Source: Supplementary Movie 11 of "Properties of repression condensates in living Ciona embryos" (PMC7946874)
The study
The authors examine how Hes transcriptional repressors and their partner corepressor Groucho/TLE are distributed and behave inside nuclei, mostly in living Ciona embryos, with some tests in cultured human HEK293 cells.

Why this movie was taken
It is one of the human-cell tests using the corelet optogenetic system, a light-controlled way to bring tagged proteins together and test the role of oligomerization. A HEK293 cell carries wild-type human HES1 fused to mCherry and sspB, together with a nuclear-localized iLID; light makes sspB bind iLID. The grey signal should be HES1-mCherry-sspB (brighter means more of it). A related movie uses a HES1 mutant unable to bind DNA. Single panel, one nucleus, laser scanning confocal, 60x objective, 37 °C. The printed clock gives seconds after activation, 0 to 178 s over 63 frames (about 2.9 s apart if evenly spaced). Scale bar 5 µm. The green strip at the right edge is not explained.

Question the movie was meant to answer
Does the distribution of wild-type HES1 in the nucleus change after light activation, and if so, how, where and when?

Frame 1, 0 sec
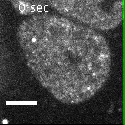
HES1 is a basic helix-loop-helix repressor. From other work, it dimerizes, binds DNA sites near target promoters, and recruits the corepressor Groucho/TLE through its C-terminal WRPW motif; TLE can itself oligomerize. Here HES1 carries mCherry and sspB. Blue light should open iLID so that it captures sspB. In the standard corelet design iLID decorates a ferritin core of 24 subunits, so light gathers many HES1 copies onto one particle within seconds. The experiment asks whether this forced multivalency is enough to make HES1 gather into larger assemblies, and whether these appear at particular nuclear sites.

At time zero HES1 is concentrated in the nucleus and sparse in the cytoplasm, as expected of a nuclear factor. Most of it is dispersed through the nucleoplasm, with fine graininess that is partly detector noise. It is somewhat depleted from a central region, possibly a nucleolus. HES1 is not fully uniform, though: a compact focus of roughly 0.7 µm sits near one end, and several smaller foci and an irregular patch lie toward the opposite side. These could be HES1 on preferred chromatin, spontaneous assemblies favoured by overexpression, or the earliest light response. They are the baseline against which any new foci must be judged.

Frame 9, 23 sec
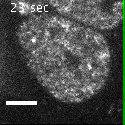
HES1 is starting to shift from a mostly dispersed pool into a coarser, patchier distribution, without yet forming a crop of new round condensates. Over the first 23 s, HES1-rich patches along the nuclear periphery and beside the central depleted region stand out more, while parts of the nucleoplasm between them look emptier; the presumed nucleolus was already poor in HES1 and barely changes. The change is gradual and modest, but the same patches recur from frame to frame, so it is more than noise.

The clearest gain is near the central region, where two faint spots give way within about 8 s to one brighter focus that then persists. The compact focus at the opposite end was there from the start and does not visibly grow, though its core is too bright to register a small gain. Two other small starting foci fade or blur into broader patches.

Total nuclear HES1 stays constant to within a few percent, so HES1 is being redistributed rather than bleached or imported. Probably light-made HES1 clusters bind more tightly where HES1 already sits on chromatin, drawing on the diffuse pool; slight focal drift could still contribute.

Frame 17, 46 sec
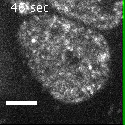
HES1 continues to gather slowly at sites it already occupies, and the nucleoplasm has not broken up into many round droplets. The clearest addition is at the edge of the presumed nucleolus, where a diffuse HES1-rich strip gives way to a close pair of small foci. They vary in brightness but recur at the same place and stand out by 46 s. The patches along the nuclear periphery also persist and look slightly more clumped, while the depleted centre stays poor in HES1.

The older focus beside the centre changes between elongated, two-lobed and compact without steady growth, so its rounder look at 46 s is not firm evidence of fusion. The compact focus at the far end is stable.

Foci hold their positions for over 20 s, which suggests anchoring, probably to chromatin. Light-driven multivalency may then strengthen binding at these sites, though this wild-type cell alone cannot show that DNA binding is required.

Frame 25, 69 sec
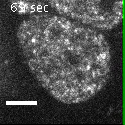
HES1 keeps building up at fixed sites, more slowly than in the first 20 s, and still without a wave of round droplets. Two gains stand out. A small focus between the centre and the nuclear edge facing the neighbouring cell is a faint patch at 46 s, sharpens by 48 s and is still there at 69 s. A HES1 patch just beyond the pair beside the presumed nucleolus also brightens and stays bright to 69 s.

A second HES1-poor region, nearer that edge, is now outlined by a broken HES1-rich rim. Parts of this rim recur throughout, but the nearly continuous arc at 69 s is too recent to count as growth. If the region is another nucleolus, HES1 may be favouring the surrounding chromatin, though no DNA or nucleolar marker tests this.

The pair beside the central depleted region alternates between a short strip and two spots without rounding up, and the older foci neither grow nor merge. This fits clusters tethered to a scaffold, probably chromatin, better than freely coalescing liquid drops.

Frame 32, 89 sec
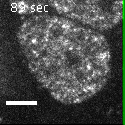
HES1 is still becoming patchier, but slowly: the HES1-rich share of the nucleus edges up by roughly a tenth between 69 and 89 s, while most clusters hold their positions and fluctuate in brightness. The best local gain is at the nuclear periphery, where a loose patch near the neighbouring cell sharpens into a small focus by about 80 s and remains there at 89 s. The focus highlighted at 69 s, between the centre and that edge, dims and blurs after 74 s, falling back most of the way toward its early level, so its HES1 is not firmly held.

The pair beside the presumed nucleolus dims by about a quarter around 80 s and appears as one compact spot at 89 s. Because the two spots fade before the single spot appears, this is not evidence of fusion. HES1 also keeps returning to parts of the rim around the second depleted region, without steadily filling it in.

Fixed positions with variable intensity probably reflect HES1 exchanging at chromatin-anchored sites, although small focal shifts and noise would look similar. The larger foci still neither grow nor merge.

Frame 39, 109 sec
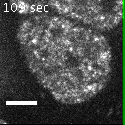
HES1 stays in a slowly fluctuating, site-bound state: clusters brighten and fade in place, and the overall pattern at 109 s closely matches that at 89 s. HES1 is meanwhile clearing from a small area between the centre and the nuclear edge facing away from the neighbouring cell. This area held almost as much HES1 as the rest of the nucleus at the start and is now down to about two thirds of the nuclear average. On its border a small focus flickers: faint at 95 s, nearly lost at 100 s, back by 103 s and sharpest at 109 s, so it remains tentative.

The peripheral focus noted at 89 s loosens around 97 s without losing HES1, then tightens at the same place and stays brighter than before 89 s, supporting a stable site. The focus beside the presumed nucleolus likewise passes from elongated to split, then back to compact, without enlarging.

HES1 thus gathers in some places while leaving others, as redistribution from a diffuse pool would produce. Recurrence at the same spots suggests molecules exchanging at fixed chromatin sites, though slight focal drift could mimic this. Nearly two minutes of clustering have still not produced growing, merging droplets.

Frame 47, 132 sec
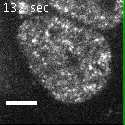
HES1 near the presumed nucleolus now occupies a curved strand rather than an isolated spot. At 109 s a compact focus sat beside a separate diffuse patch. By about 118 s HES1-rich material links the two, and from 123 to 132 s the link sharpens into an arc about 2 µm long, with HES1 in the former gap rising from about 1.3 to 1.8 times the nuclear average. It stays elongated and beaded instead of rounding up, as expected if HES1 decorates an extended scaffold, probably chromatin. A slight focal shift bringing more of an existing strand into view could look the same.

HES1 also brightens on the rim of the second depleted region, where a loose patch becomes a compact, elongated clump by 129–132 s. The candidate site from 109 s dims within about 6 s but does not vanish, and another small focus nearer the presumed nucleolus flares at 115–118 s and fades again.

The older large foci keep their places without growth; the compact one at the far end loses about a tenth or more of its HES1 after 119 s, and the peripheral focus becomes dimmer and more drawn out. HES1 is thus still reorganizing locally, along fixed structures rather than into coalescing drops.

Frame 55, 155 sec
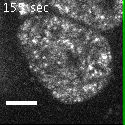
HES1 holds the curved strand beside the presumed nucleolus for the whole interval, so this is now a site lasting over 30 s. The strand thickens and thins, nearly breaks into beads at about 152 s, then reconnects by 155 s in the same place. It does not round up, which again suggests HES1 exchanging along an anchored scaffold, probably chromatin, rather than a liquid drop relaxing.

The oldest and most compact focus, at the far end of the nucleus, changes the other way: it loses roughly a quarter of its starting HES1 excess by about 146 s, then begins to recover by 155 s. It may release HES1 and recapture it, or dip briefly out of focus.

Elsewhere the rim clump seen at 132 s fluctuates but stays brighter than before 110 s, so it is a lasting gain. In the nucleoplasm between the strand and the nuclear edge facing away from the neighbouring cell, the spot that flared near 115 s returns as a compact focus at about 146 s and is present at 155 s. Two small foci nearer that edge persist and look sharper, one of them the candidate from 109 s. The peripheral focus turns compact again.

Gains at some sites and losses at others point to redistribution with little net growth, although slight focal drift could contribute.

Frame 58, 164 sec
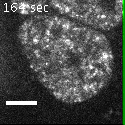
HES1 keeps redistributing among sites it already occupies, with no clear net growth. The strand beside the presumed nucleolus stays put but changes form: its beaded arc is brightest at the nucleolar end at 158 s, becomes a continuous band at 161 s, and is a shorter, broader and dimmer clump by 164 s. One frame of this shape is not evidence of droplet-like relaxation; a flexing chromatin scaffold, HES1 exchange or a slight focal shift could each produce it.

Along the nuclear edge facing the neighbouring cell, a loose HES1 patch tightens by 158 s and stays distinct to 164 s, while a small spot beside it spreads into a short streak. The older peripheral focus softens, and the recurrent focus between the strand and the opposite edge fades again after 161 s. Of the two foci nearer that edge, the candidate from 109 s is lost by 164 s and only the other remains distinct. The compact focus at the far end, dimmed earlier, regains most of its HES1. Local assembly therefore still looks reversible, probably on anchored chromatin.

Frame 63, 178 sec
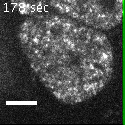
HES1 ends the movie still exchanging among fixed sites, with no late burst of assembly. The strand beside the presumed nucleolus argues most clearly against droplet behaviour: the short, broad clump at 164 s is drawn out again by 167 s, then stays elongated and beaded to 178 s. The shortening was therefore a brief fluctuation, and HES1 probably follows an anchored chromatin scaffold there.

At the nuclear edge facing the neighbouring cell, the HES1 streak resolves into a spot, blurs and dims around 172 s, and returns at nearly the same place by 175–178 s. The small focus toward the opposite edge peaks at 169 s and then dims, but remains above its level in the first minute. The large foci at both ends persist without clear growth. HES1 again outlines much of the second depleted region, though the rim stays patchy.

Over three minutes, HES1 became modestly patchier while its nuclear total held steady: HES1-rich areas roughly doubled, to about 7% of the nucleus, with half of that gain in the first 50 s and the rest accumulating until about 140 s. Light-driven clustering is a plausible cause, but without a pre-light record this nucleus alone establishes neither that nor a need for DNA binding.

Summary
HES1 is a DNA-binding repressor that recruits Groucho/TLE through its WRPW motif [PMC6418302]. In the corelet design, light couples sspB-tagged protein to iLID on a 24-subunit ferritin core [PMC12254321], raising local valence so that weak HES1 contacts act together. At 0 s HES1 is mostly dispersed through the nucleoplasm, with a few foci already present. By 23–46 s it is patchier, with HES1-rich clumps at the periphery and beside a presumed nucleolus. Clustering then slows but continues to about 140 s, while individual clusters brighten and fade in place. HES1 also clears from parts of the nucleoplasm; one small area falls from near the nuclear average to about 60% of it. From about 118 s, HES1 marks a curved strand roughly 2 µm long beside the presumed nucleolus; it remains beaded and elongated to 178 s, apart from a brief shortening at 164 s. No wave of growing, fusing round droplets appears. HES1 probably exchanges at anchored sites, with chromatin the likely scaffold. Slight focal drift could produce some of the flicker.

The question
Yes, the distribution changes: wild-type HES1 goes from mostly dispersed to a modestly coarser network of small, irregular, largely fixed clusters. Its spatial contrast rises by about a quarter and HES1-rich areas roughly double, from about 3.5% to 7% of the nucleus. About half the change comes in the first 50 s and most of the rest by 140 s. It occurs along the nuclear edge, around depleted regions and at sites that held HES1 from the start; comparing 0, 46, 132 and 178 s shows it best. Total nuclear HES1 and background stay steady, so bleaching or rescaling does not explain it. Foci at 0 s and the lack of a pre-light record or dark control still leave light causation unproven.

The companion movie of the DNA-binding mutant is informative. Mutant HES1 starts nearly even, then forms dozens of small discrete foci across the nucleus within a minute, and its contrast rises about fourfold. HES1 clustering in the corelet system therefore does not need DNA binding. DNA binding more likely gives wild-type HES1 its early pattern and holds it at fixed sites, limiting further assembly. This compares one nucleus of each, possibly at different expression levels.

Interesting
The neighbouring nucleus also changes from fairly even HES1 at 0 s to distinct foci by 46 s, and its contrast rises by more than half by the end. This suggests a shared response rather than one cell's peculiarity, though both share the same imaging conditions. Confidence: moderate. Test: score many nuclei with and without blue light, and with sspB-free HES1.

The compact focus at the end of the nucleus away from the larger peripheral patch holds steady for about 100 s, loses about a quarter of its HES1 excess by 146 s, then regains most of it, with almost no change in width. It may give up HES1 to other sites and recapture it, or drift briefly out of focus. Confidence: low. Test: z-stacks, with photobleaching of this focus and of newer clusters.

HES1 increasingly outlines a depleted region near the neighbouring cell, and clears from other areas that began less depleted, while the most depleted region, the presumed nucleolus, hardly changes. HES1 may be concentrating on some chromatin domains at the expense of others. Confidence: moderate for the clearing, low for the cause. Test: co-image a nucleolar marker, DNA and H3K9me3 for wild-type HES1 and the DNA-binding mutant.

